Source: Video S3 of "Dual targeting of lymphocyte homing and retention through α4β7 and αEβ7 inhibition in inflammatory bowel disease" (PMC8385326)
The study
The authors use mouse models and patient samples to ask what the integrins α4β7 and αEβ7 each do in T cell traffic in the gut. E-cadherin on intestinal epithelial cells is the known ligand of αEβ7.

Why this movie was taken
To follow T cells near the epithelium in live mice. tdTomato+ OT-1 CD8+ T cells (ovalbumin-specific) were transferred into E-cadherin-CFP mice, which were then immunised orally with cholera toxin:OVA. Three days later the mice got anti-αE blocking antibody; two-photon imaging from the luminal side of the ileum was done three hours after that. Green: E-cadherin-CFP, intestinal epithelium. Red: tdTomato signal. Blue or purple bodies: T cells as displayed by the tracking software. Lines: cell paths, coloured by time (colour bar at lower right). Single panel; printed clock 0 to 9 min 4 s, 26 frames; scale bar 30 µm.

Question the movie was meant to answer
How do activated T cells move, and how do they relate to the epithelium, when αE is blocked?

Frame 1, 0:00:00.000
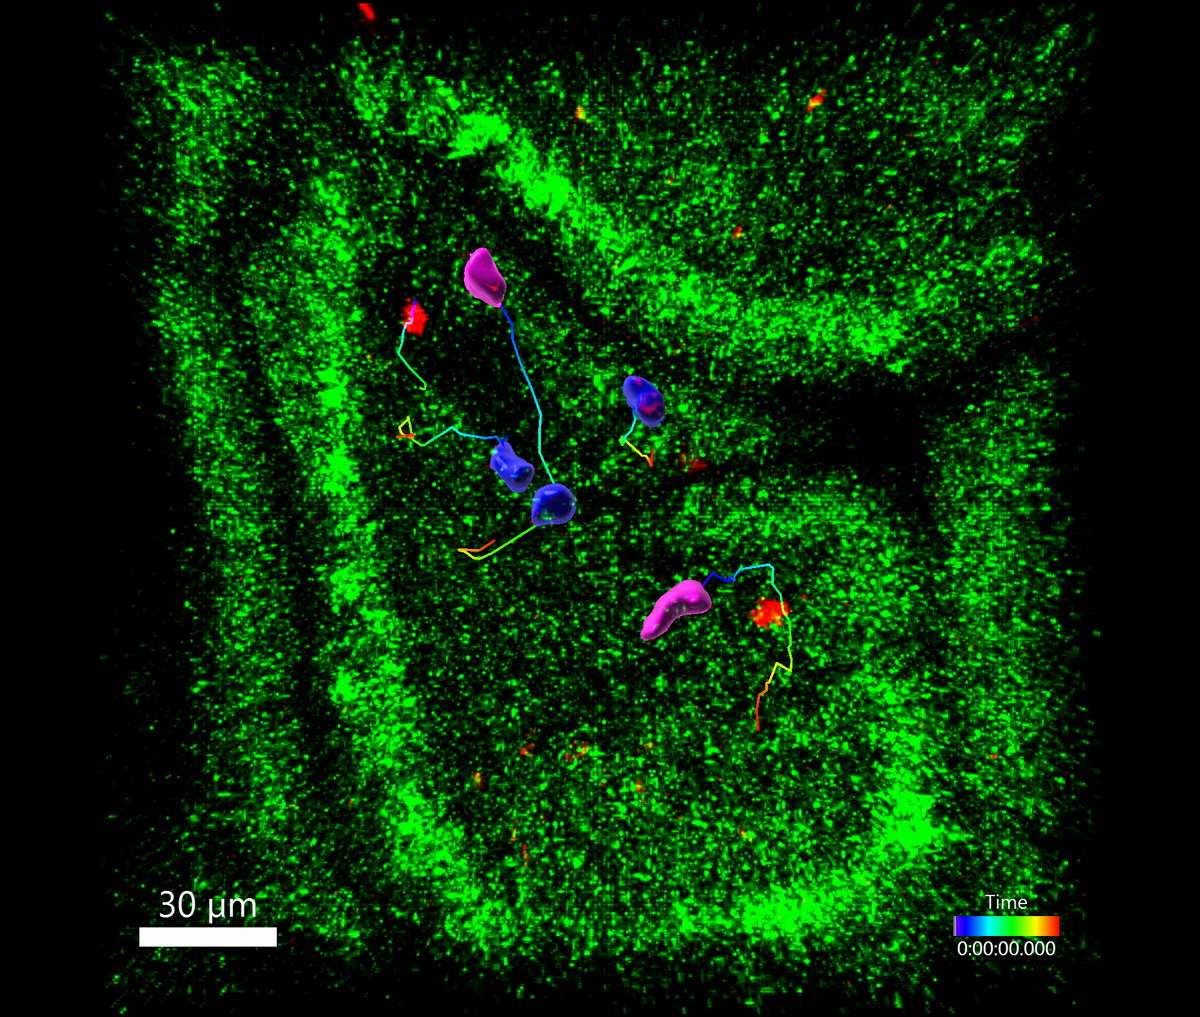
The ileal villus is a projection of mucosa in which a single layer of epithelial cells, joined by E-cadherin, encloses a lamina propria core of stroma, vessels and immune cells. Activated CD8+ T cells primed in gut lymphoid tissue typically enter this core from blood, using α4β7 (PMC4318394). They crawl by actin-driven, amoeboid movement, and some cross the basement membrane to lodge between epithelial cells. TGF-β induces αEβ7 on many of them, and αEβ7 is thought to increase their retention (PMC8525869). Here anti-αE has had three hours to act, so the test is whether OT-1 cells still move and approach the epithelium without that link.

Seen from the lumen, the villus is cut across: a bright lateral E-cadherin wall, an opposite wall that folds inward, and a fainter wall separated by a dark luminal cleft from the bright epithelium of the next villus. Of five rendered T cells, two lie in the core about 30 µm from bright epithelium. Two overlie the fainter wall, one near the narrow end of the profile and one more central, so a position within epithelium cannot be excluded. The fifth, stretched to about 17 µm like a polarised lymphocyte, lies about 11-14 µm from the fold. Other tdTomato bodies are not rendered. The tracks preview later movement; αE occupancy is not visible.

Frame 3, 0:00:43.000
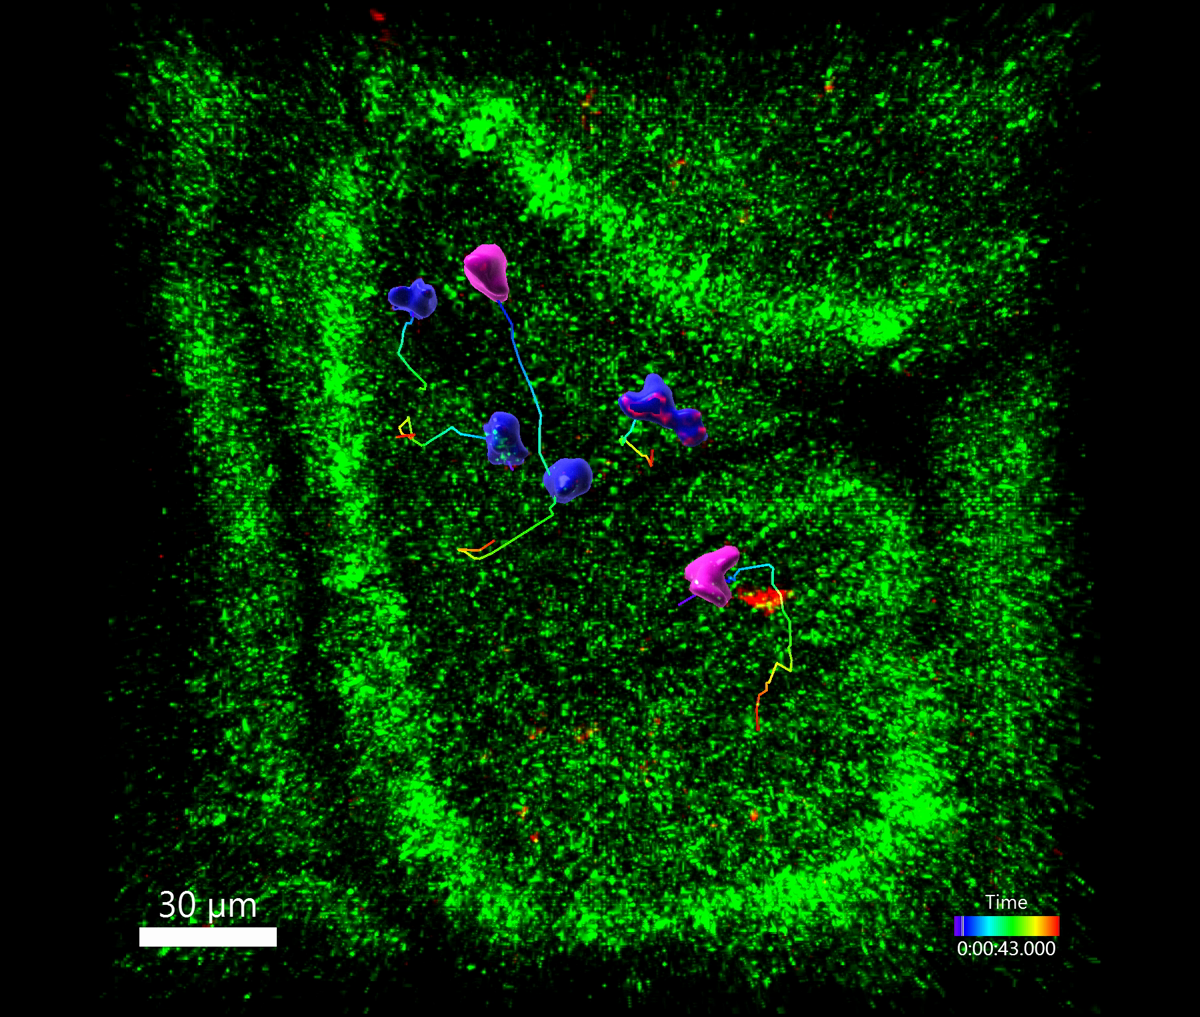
Under αE blockade, OT-1 cells still crawl inside the villus, and one heads for the epithelium. The elongated cell beside the inward fold travels about 11 µm in 43 s, or about 7-8 µm once tissue movement is removed (roughly 10-12 µm/min). It cuts its distance from the fold's E-cadherin band from about 14 to 6 µm and changes from a stretched to a forked body. Forking suggests competing actin-rich protrusions, as amoeboid cells use to sample routes. In culture, T cells lacking αE slowed inside epithelial organoids but not outside them (PMC8152227), so crawling in the core need not require αE.

Two core cells shift about 6 µm, but in the last 22 s all the rendered cells and the epithelial walls step the same way, so much of this is tissue movement. The cell at the narrow end hardly moves. The central cell appears to send out a narrow process and nearly doubles in length to over 20 µm; however, dim tdTomato signal already lay where its tip ends, so two bodies may have been merged. The newly rendered lobed cell near the lateral wall was likewise already present. No cell clearly enters a bright E-cadherin band.

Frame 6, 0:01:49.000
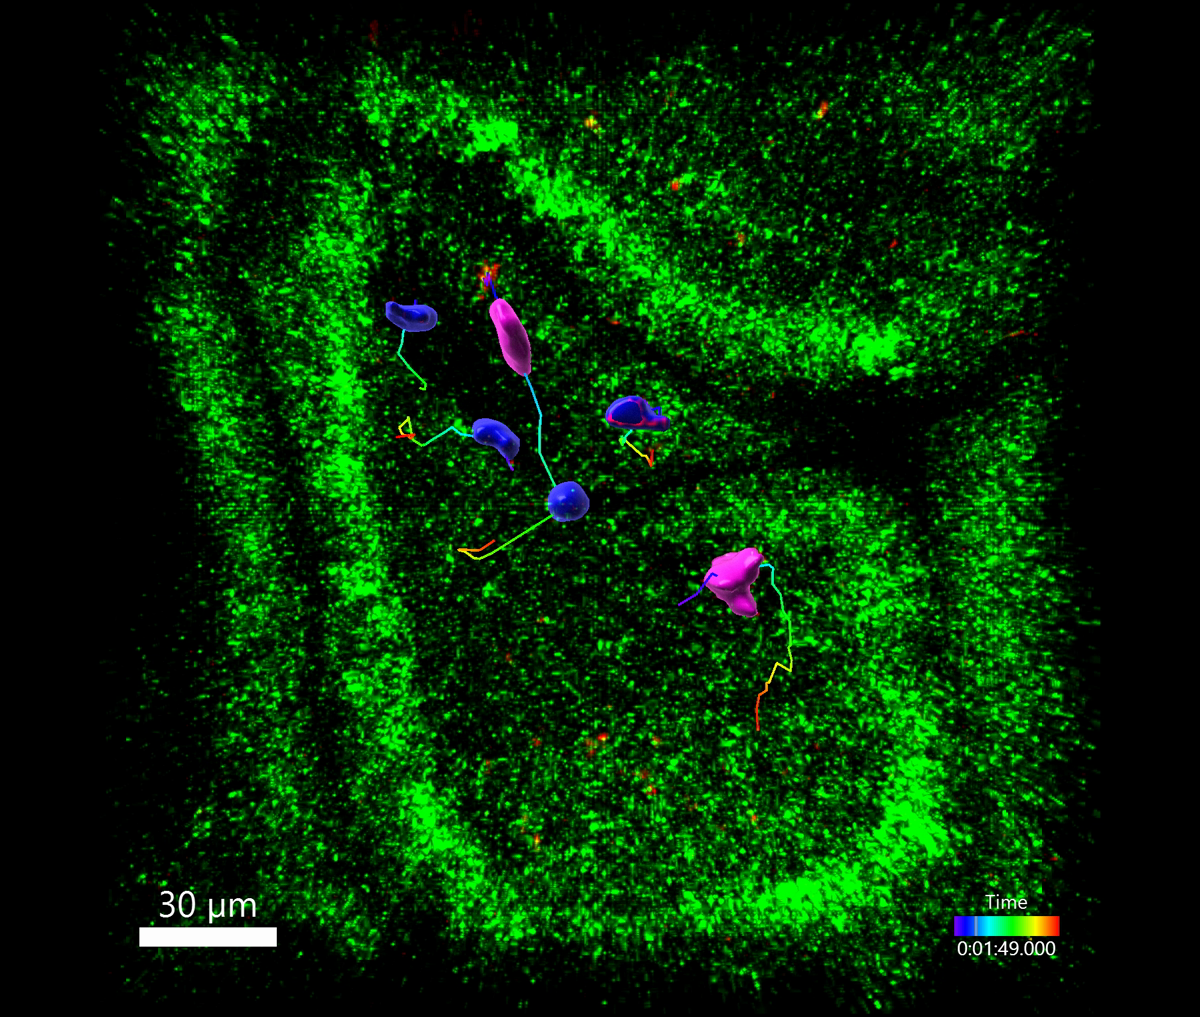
Under αE blockade, OT-1 cells switch independently between pausing and running, and two of them meet. The cell at the narrow end, which barely moved earlier, now travels about 15 µm into the core in 66 s, of which some 2-3 µm is tissue drift. It heads off the fainter E-cadherin wall it had overlain, away from epithelium. Its body first measures 19 µm, then 13 µm as tdTomato signal detaches at the rear, so that stretch probably joined a second cell or a trailing piece. The next lengthening, to about 18 µm, fits actin pushing the front forward before myosin contraction brings up the rear.

Beside the inward fold, the forked cell's rendered body joins a tdTomato body that had been separate, and its area grows by roughly half. This is probably two cells touching or overlapping in depth, so the body's new lobe and small net shift do not measure one cell's behaviour. They lie about 4-6 µm from the fold's E-cadherin band. The central cell shortens as tdTomato signal reappears beyond its tip, which supports two bodies. The round cell shifts little more than the tissue. No cell clearly enters a bright band.

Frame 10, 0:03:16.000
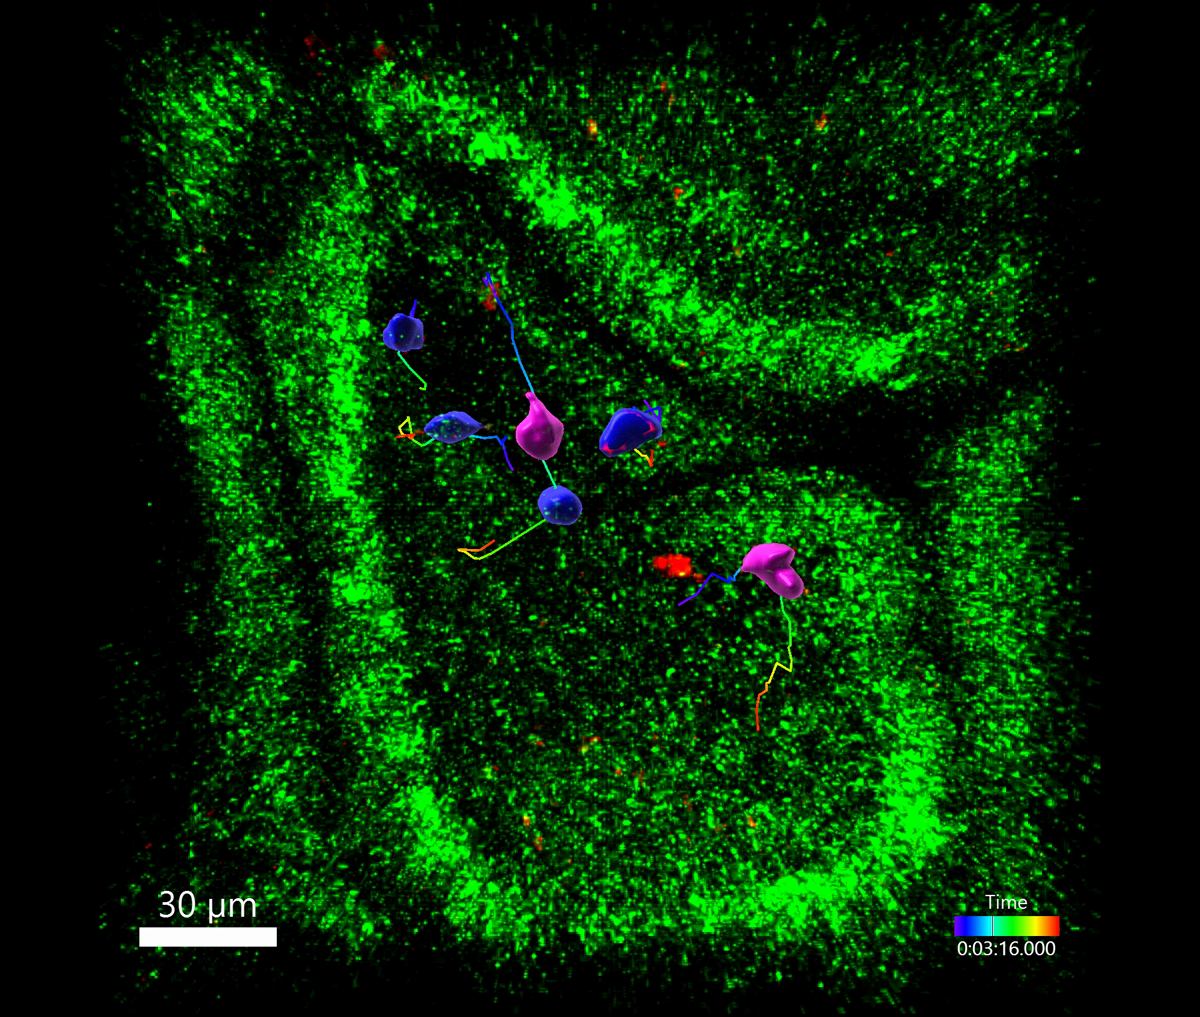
Under αE blockade, the runner from the narrow end keeps going, so its earlier burst has become sustained migration. It covers about 20 µm in 87 s at a fairly even pace. Its long body shortens into a broad front with a narrow tail pointing back along its path, as expected of a leading edge and a contracting uropod. It is nearing the round cell, which stays paused.

The cell between the runner and the lateral wall crawls about 10 µm toward that wall, roughly halving its distance but not reaching the E-cadherin band. The upper cell beside the wall is nearer still, about 4 µm away, and stays there. So cells can lie close to epithelium under blockade, though direction may be chance.

Beside the fold, the joined body stretches to about 22 µm and separates by 2:54 into two bodies. The rendered one lies on the fold side and reaches, or comes within a few micrometres of, the inner edge of its E-cadherin band. The other, now unrendered, lies on the side where the rendered cell began, so the tracking label may have passed from one cell to the other. The central cell's brief loss is a tracking gap, because its tdTomato signal persists.

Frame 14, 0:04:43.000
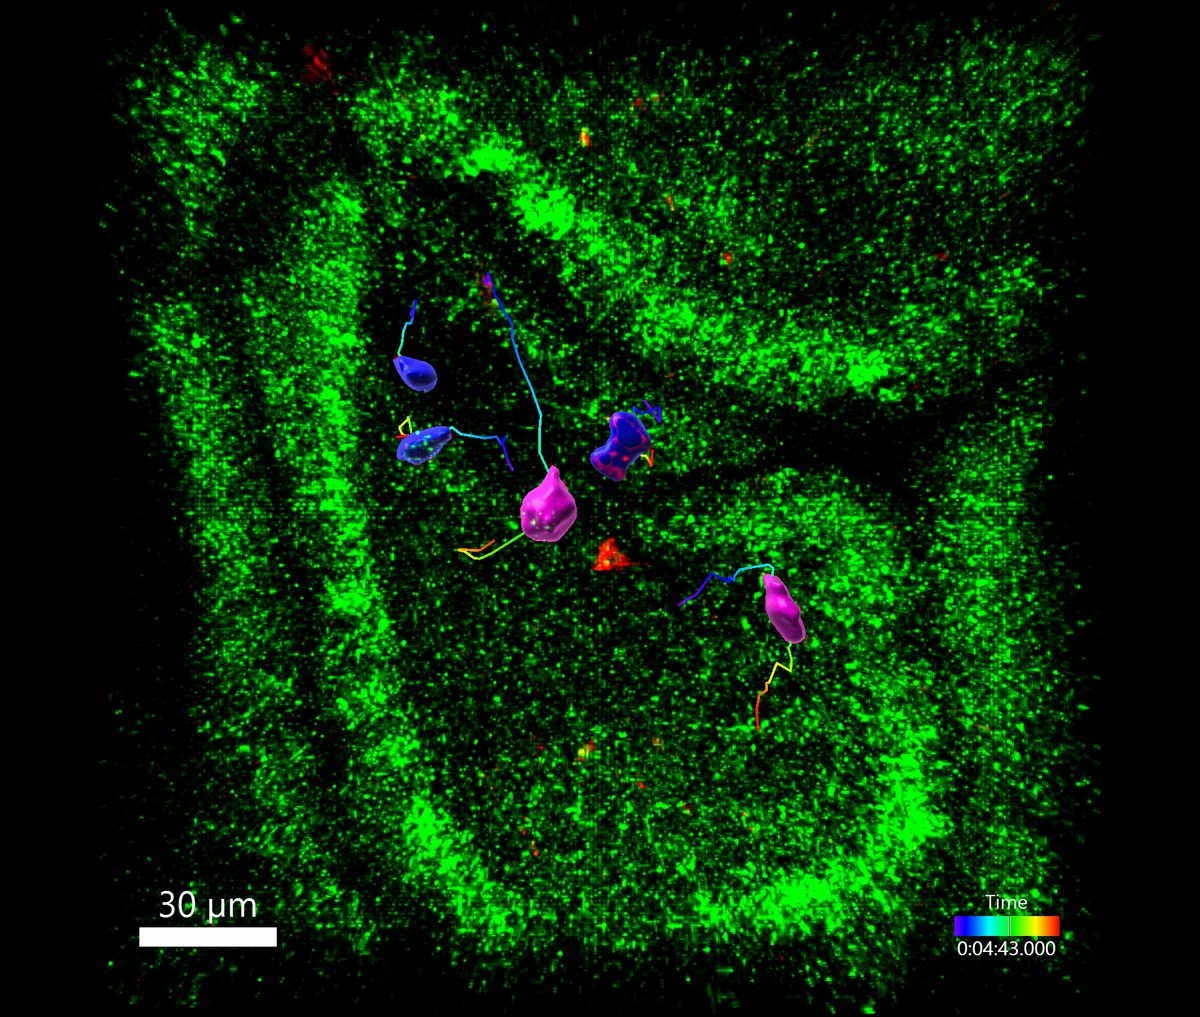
Under αE blockade, OT-1 cells meet, turn and crawl independently. The runner reaches the paused round cell within about 43 s, and from then the two are rendered as one body, first two-lobed, then compact. This is probably contact or overlap in depth rather than fusion; the shared outline cannot show a synapse or signalling.

The cell against the inward fold stretches sideways, then loses its lobes and forms a single elongated body as it turns and moves along the fold. This fits one actin-rich front winning over its rivals. The unrendered tdTomato body it parted from crawls about 14 µm the opposite way, too far and steady for drift, so it is almost certainly a second cell.

Near the lateral wall, one cell moves about 5 µm closer while its upper neighbour does the reverse: it elongates and crawls about 8 µm along and away from the wall, so its gap to the E-cadherin band widens from about 4 to 8 µm. Nearness here is therefore reversible within a minute or so. Neither visibly enters the band.

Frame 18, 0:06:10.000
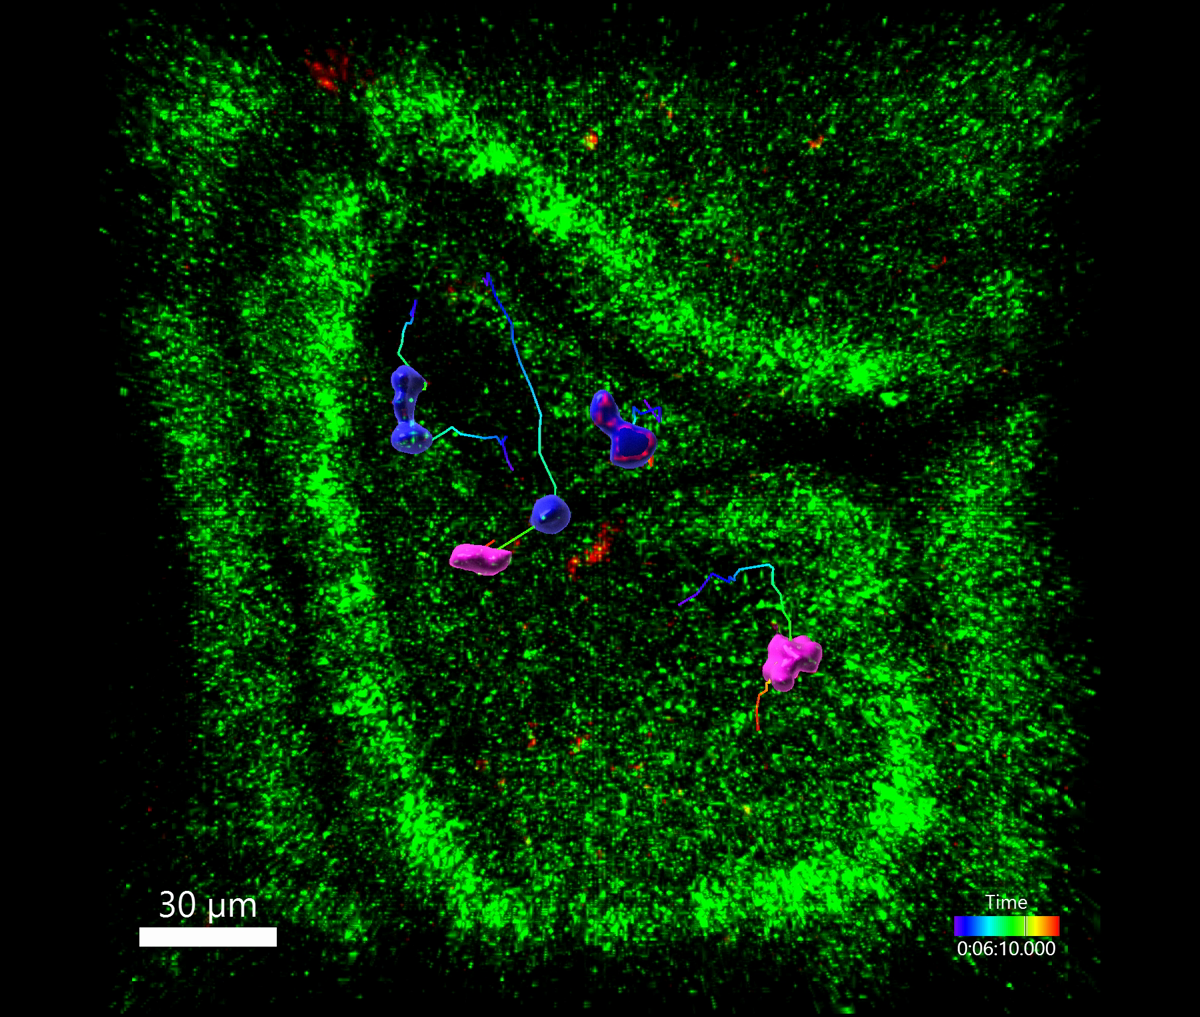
Under αE blockade, OT-1 cells make brief encounters and then move on. The body shared by the runner and the round cell stretches into two lobes and separates by 5:48, which supports contact or overlap in depth rather than fusion. The joining lasted under two minutes, so no lasting pair forms. One cell stays rounded in place; the other, probably the runner, crawls toward the lateral wall and is still advancing, about 17 µm short of the E-cadherin band. In lymph nodes, sustained slowness marks stable contact with an antigen-presenting cell (PMC6743022), so the round cell could be held by an unlabelled partner, but none is visible here.

The cell beside the fold advances about 11-13 µm along it while its single elongated body becomes three-lobed. Competing protrusions have probably returned, and its pace drops as they appear. Beside the lateral wall, the upper cell stretches along the wall until it touches its neighbour, which barely moves beyond tissue drift. The central body gains a blunt extension after a small separate body appears next to it, so this may be a second cell joining the outline rather than a protrusion. No cell clearly enters a bright E-cadherin band.

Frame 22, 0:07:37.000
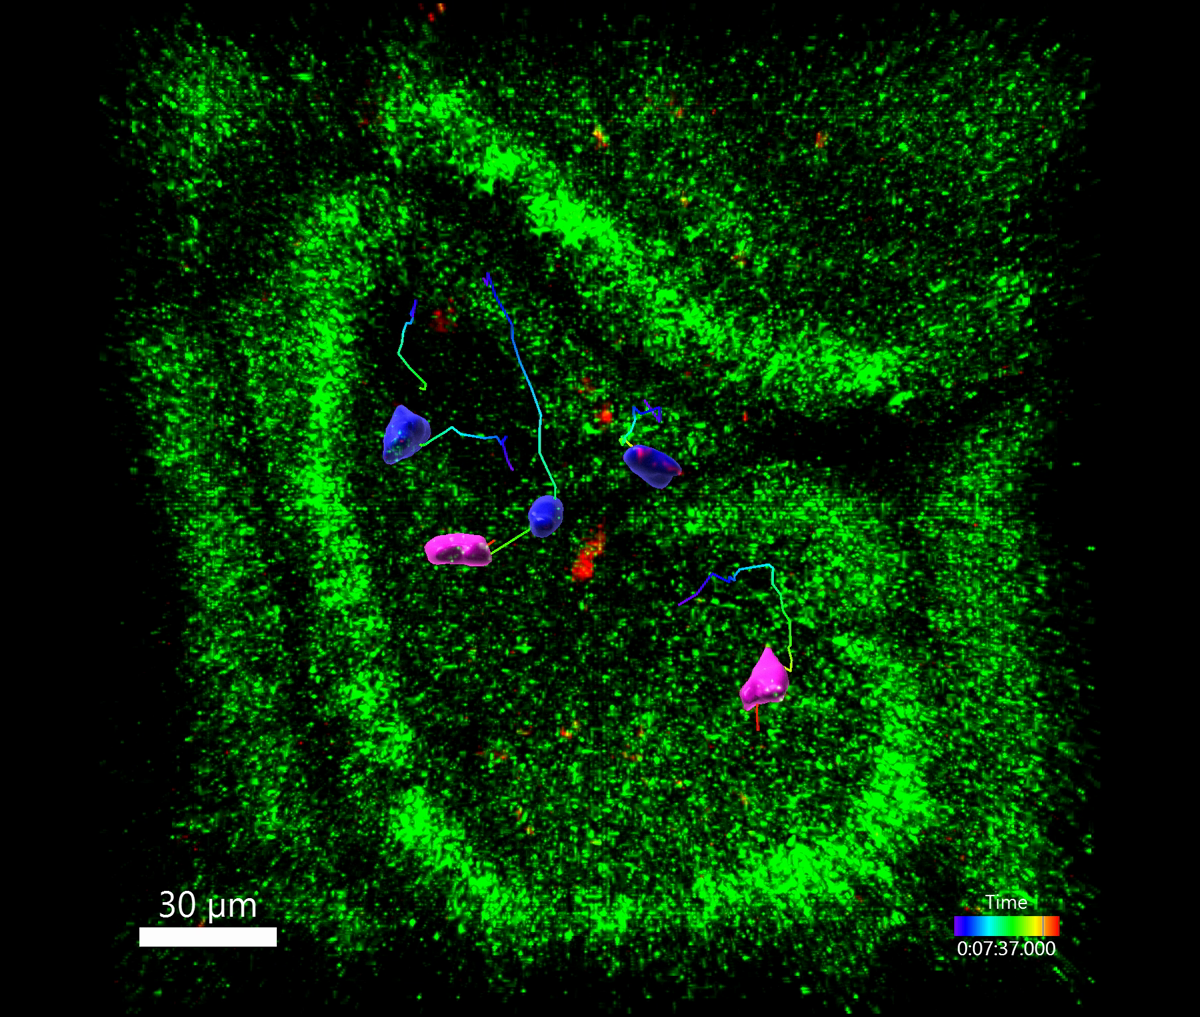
Under αE blockade, the OT-1 cells keep repolarising and inching through the villus. The three-lobed cell beside the fold loses its side lobes within about 22 s, elongates, then forms a broad front with a tapered tail pointing back along its path, having travelled about 7 µm. Its extra protrusions were probably retracted as one front and uropod re-formed, and the new course takes it farther from the fold's E-cadherin band. The probable runner creeps about 4 µm closer to the lateral wall, then stalls roughly 13 µm short, while the round cell stays parked.

The central cell's rendered body moves about 6 µm away, leaving tdTomato signal where the blunt extension had been. A second cell, or a trailing piece, is therefore more likely than a protrusion that was pulled back.

Beside the lateral wall, the touching pair becomes one compact body, but its projected area stays well above that of either cell before they joined. Both cells are therefore probably still there, overlapping in depth, rather than one having left or entered the epithelium. The pair remains about 8 µm from the band, so proximity without visible entry persists.

